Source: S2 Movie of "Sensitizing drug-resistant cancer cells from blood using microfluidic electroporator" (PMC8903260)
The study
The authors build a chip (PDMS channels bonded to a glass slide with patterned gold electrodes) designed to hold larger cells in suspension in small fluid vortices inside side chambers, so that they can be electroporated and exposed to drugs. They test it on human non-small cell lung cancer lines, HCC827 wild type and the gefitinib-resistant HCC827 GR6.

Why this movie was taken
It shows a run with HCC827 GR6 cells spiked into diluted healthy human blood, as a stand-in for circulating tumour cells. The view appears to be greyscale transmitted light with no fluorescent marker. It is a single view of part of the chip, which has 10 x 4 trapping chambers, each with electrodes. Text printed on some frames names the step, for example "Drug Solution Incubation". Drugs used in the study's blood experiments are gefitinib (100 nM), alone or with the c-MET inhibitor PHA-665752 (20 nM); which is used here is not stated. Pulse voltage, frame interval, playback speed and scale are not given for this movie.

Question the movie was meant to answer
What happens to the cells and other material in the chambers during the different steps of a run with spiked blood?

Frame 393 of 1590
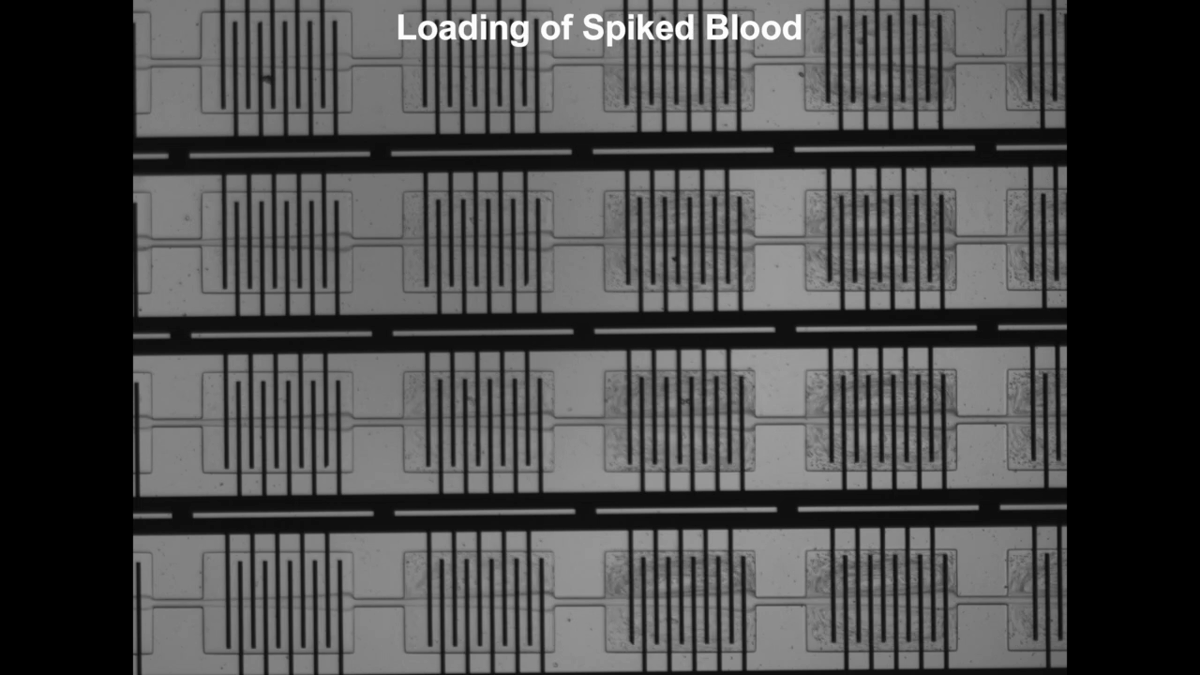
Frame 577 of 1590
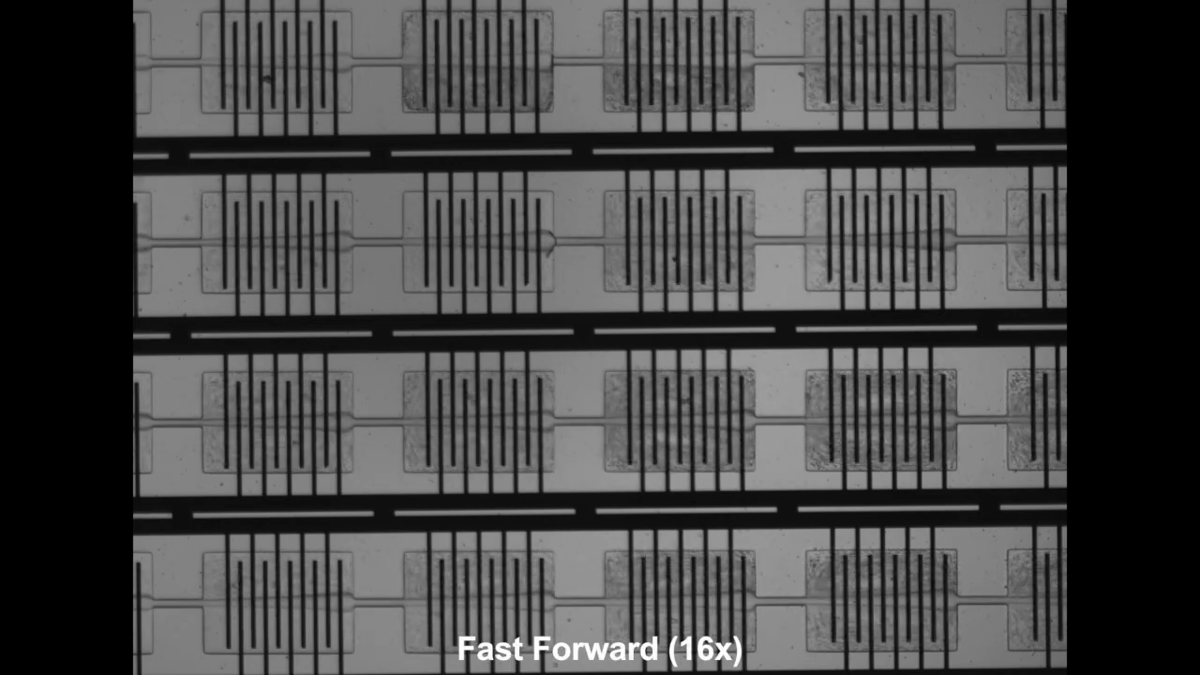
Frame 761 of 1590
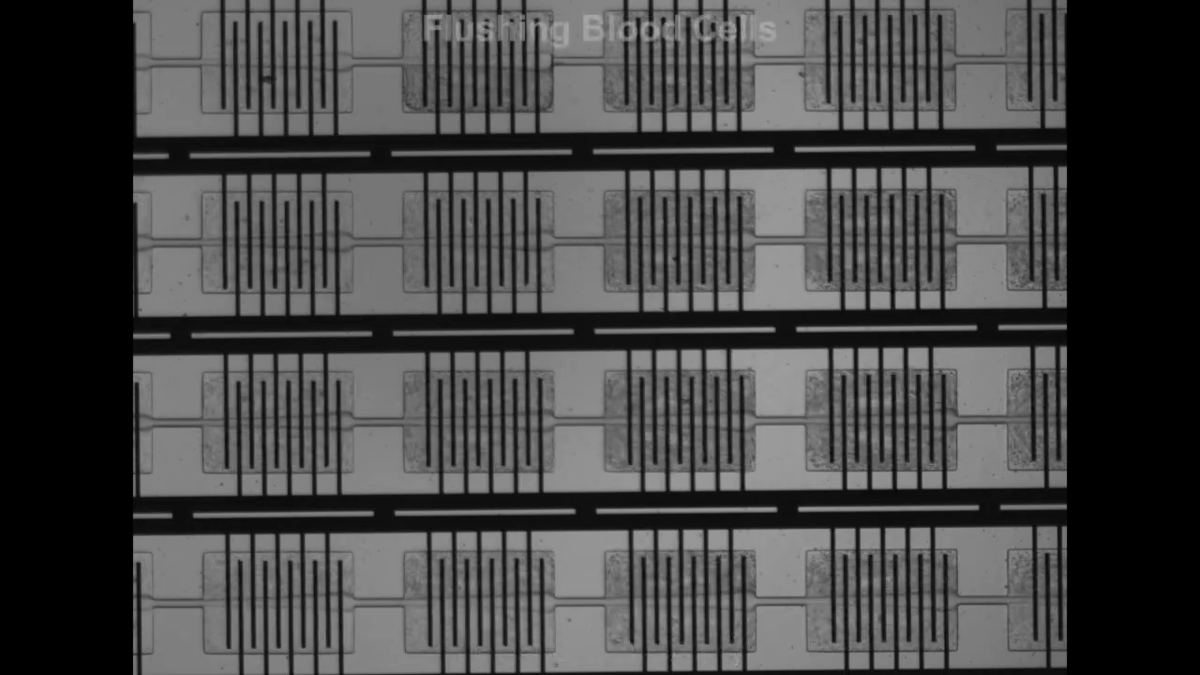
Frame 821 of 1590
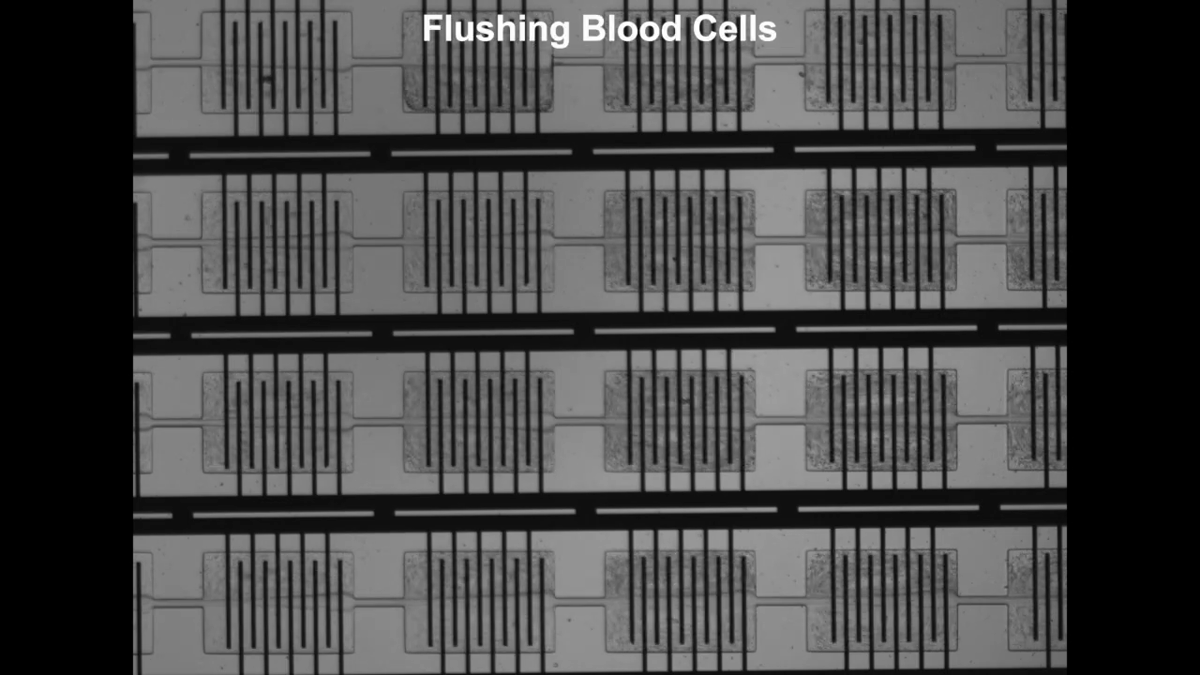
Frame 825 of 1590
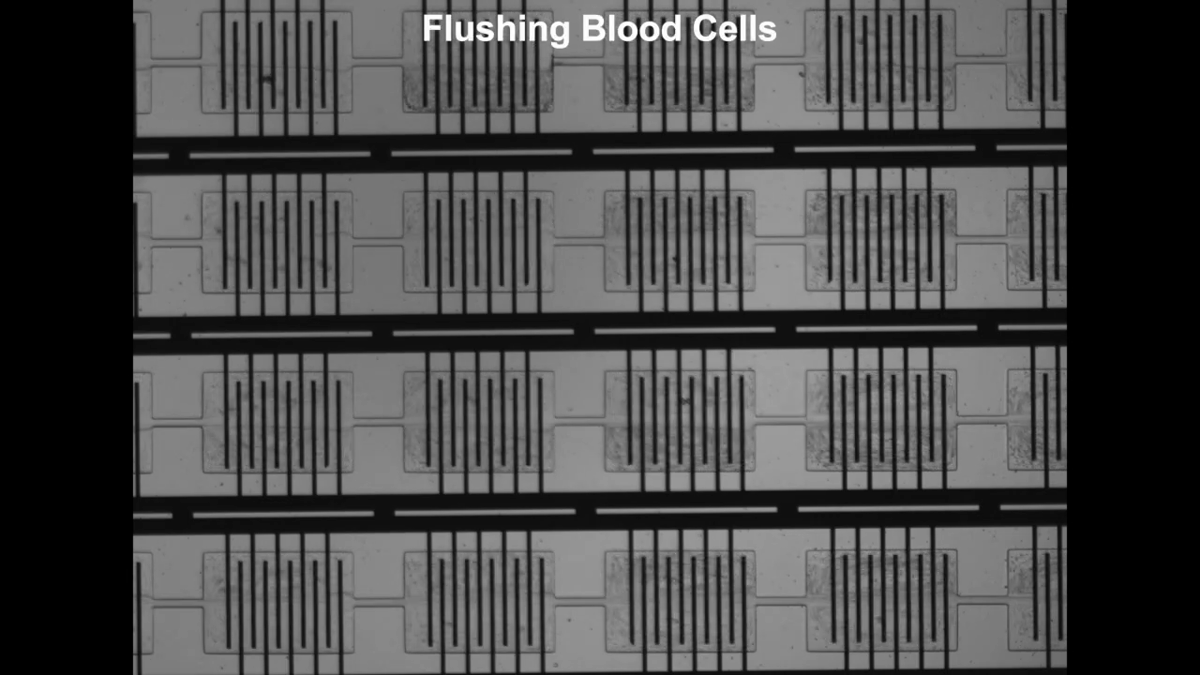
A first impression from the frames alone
One lodged object switches a whole row's vortices between full and nearly empty, and the effect is reversible. Frames: the second, third and fourth chambers of the second row thin at once when a strand lodges at the second outlet, while the other rows keep their load. The downstream chambers refill in steps as the strand leaves and a similar object sits at the next outlet and then goes. Inference: the trapped red-cell load is very sensitive to small changes in row flow, so a fibre, clot or cell aggregate can unload several chambers. If this happens to target cells, capture efficiency would depend on clot history. The object might itself be a tumour-cell or platelet-tumour aggregate.

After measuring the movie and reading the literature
A lodged strand can empty downstream blood-cell vortices
In one run of a cell-trapping chip, blood-cell shading in three successive chambers fell by roughly half to three quarters when a strand of debris stuck at a chamber exit and recovered as it moved on, but two other lodgings gave no drop or a gain, and the cause was not tested.

Three needed tests could not be run: flow speed in row 2, deliberate lodging, and staining of the strand. The cause is therefore inferred. The evidence is one run with four lodgings by two objects: two lowered chamber load, one did nothing visible, one was followed by a gain.

The chip traps large cells in vortex pairs in chambers strung in series. During blood loading the vortices also darken with small blood cells. A strand is seen at the exit of the chamber before ch1 in frames 502-505, at the ch2 exit in 508-622, at the ch3 exit in 625-646, and is gone at 649.

Between 505 and 508, optical density fell to 24-45% of its earlier value in ch3 and ch4 and to 32-58% in ch2, in one sampled step, while rows 3 and 4 did not move. When the strand moved to ch3's exit, ch2 and ch3 recovered; when it left, ch4 recovered fully. Drift and brightness changes are excluded. The first position gave no drop, though it lasted only two sampled frames.

A flow change through the whole row fits less well: ch1, in series, shows no step at any of the three times, and ch3 refilled while the strand stayed at ch2. But ch1 carries little load and has no positive control, so this remains possible.

Red cells run in two near-wall lanes. Upstream lanes changed about 2% in total; downstream edges weakened, and with the strand at ch3 the lanes in channel 4-5 nearly merged, then separated on release. A review says wall-ward focusing favours entry into vortices. Hence a local disturbance of jet and lanes is my best explanation, at about even odds. Several measurements go against it. With the strand at ch2, no cells visibly moved to the centre of channel 2-3. Ch3 refilled although those lanes stayed weak. Ch2, upstream of the strand at its own exit, also thinned.

In row 1, a small object at the ch2 exit from frame 466 coincided with a gain in the lower vortices of ch2 to ch4; the lane test there was inconclusive, and row 3 also stepped up slightly near 450 without an object I looked for.

Return was not exact: ch3 and ch4 settled 1.44-1.57 times higher, part of which may be general filling seen elsewhere. Tumour-cell loss is not shown.

The text passages, figures and reviewer files opened do not mention the event; S1 Movie cannot test it. It is a useful single instance of known inertial-focusing physics, not new biology.

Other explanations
1. Row-wide flow reduction by partial blockage (the first reader's mechanism): about 0.25. For: one-step onset in three chambers; host ch2 thins; authors say trapping depends on flow; lower Reynolds number moves lanes off the wall. Against: ch1 in series shows no step at 508, 625 or 646; 0-1 and 1-2 sums change 2%; ch3 refills with the strand in place. Weakness: ch1 carries little load and its sensitivity to flow has no positive control, so this is not excluded.
2. A transient surge or bubble that moved the strand and emptied the chambers together: about 0.15. For: strand arrival and drop share one sampled step. Against: low state in ch4 persisted for 114 frames and recoveries coincide with two further strand moves.
3. Fall in red-cell concentration entering row 2: under 0.05. Channel 0-1 sum changes 2%.
4. Edit splice, drift, focus or brightness: under 0.02 (drift 0.2 px or less, wall OD stable, rows 3 and 4 flat).
5. For row 1, coincidence with the start of fast forward rather than the object: unlikely but not excluded. Row 3 bottom halves (ch2-ch4) also stepped up by about 0.05 at 448-451, and I did not look for an object there, so load can jump without a known object.
Also, rows 1 and 4 have unequal top and bottom loads for long periods (row 4 ch4 T 0.24, B 0.11), so one-sided filling is not proof of a lodged object.

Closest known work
Nearest opened: PMC6780945 (passages), a review of inertial focusing with laminar vortices. Same: particles focused nearer the wall are more likely to cross the separatrix; lane position depends on Reynolds number. Left as new: debris lodging in a running device and its effect on individual chambers in series.
PMC4914319 (passages), Vortex HT. Same: chambers in series; small blood cells enter vortices only transiently; lower flow dissipates vortices. Differs: clogging mentioned for filters in the passages read.
PMC5357946 (passages), parent electroporator from the same group; keyword search for clog/debris found nothing relevant.
Not opened, search-result openings only: PMC8303296, designed micro-obstacles regulating vortices in curved channels; PMC13029181, simulated red-cell distribution in a sudden expansion.
The search covers titles and abstracts of open papers only.

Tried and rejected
Jet flare width at chamber exits as a flow proxy: ch1 stayed 15-16 px during ramp-up as well as the event, so the measure failed its positive control and is not used as evidence; ch3 width fell 18->16 px and ch4 19->18 px with the strand at ch2, which is compatible with either a jet or a flow change.
Large-object counts to test tumour-cell loss: zero before blood. Row 2 ch1 unchanged (16.0 to 16.1). After the flush row 2 ch2 had the fewest of 16 chambers (0.5-0.7 per frame; the others 1.9-15.1), but counts in ch2-ch4 during loading are swamped by red cells, ch2 had about 170 frames to refill, and an unblocked chamber (row 3 ch2) was also low (3.0-3.9). Row 2 ch3 and ch4 ended ordinary (7.2, 9.2), against a lasting loss there. No claim is made.
Lane-profile test in row 1: inconclusive, since the rise also appears upstream of the object and in other rows.
Row 1 top half could not be measured with confidence because of the electrode gap and caption. Strand identity cannot be told without stain.

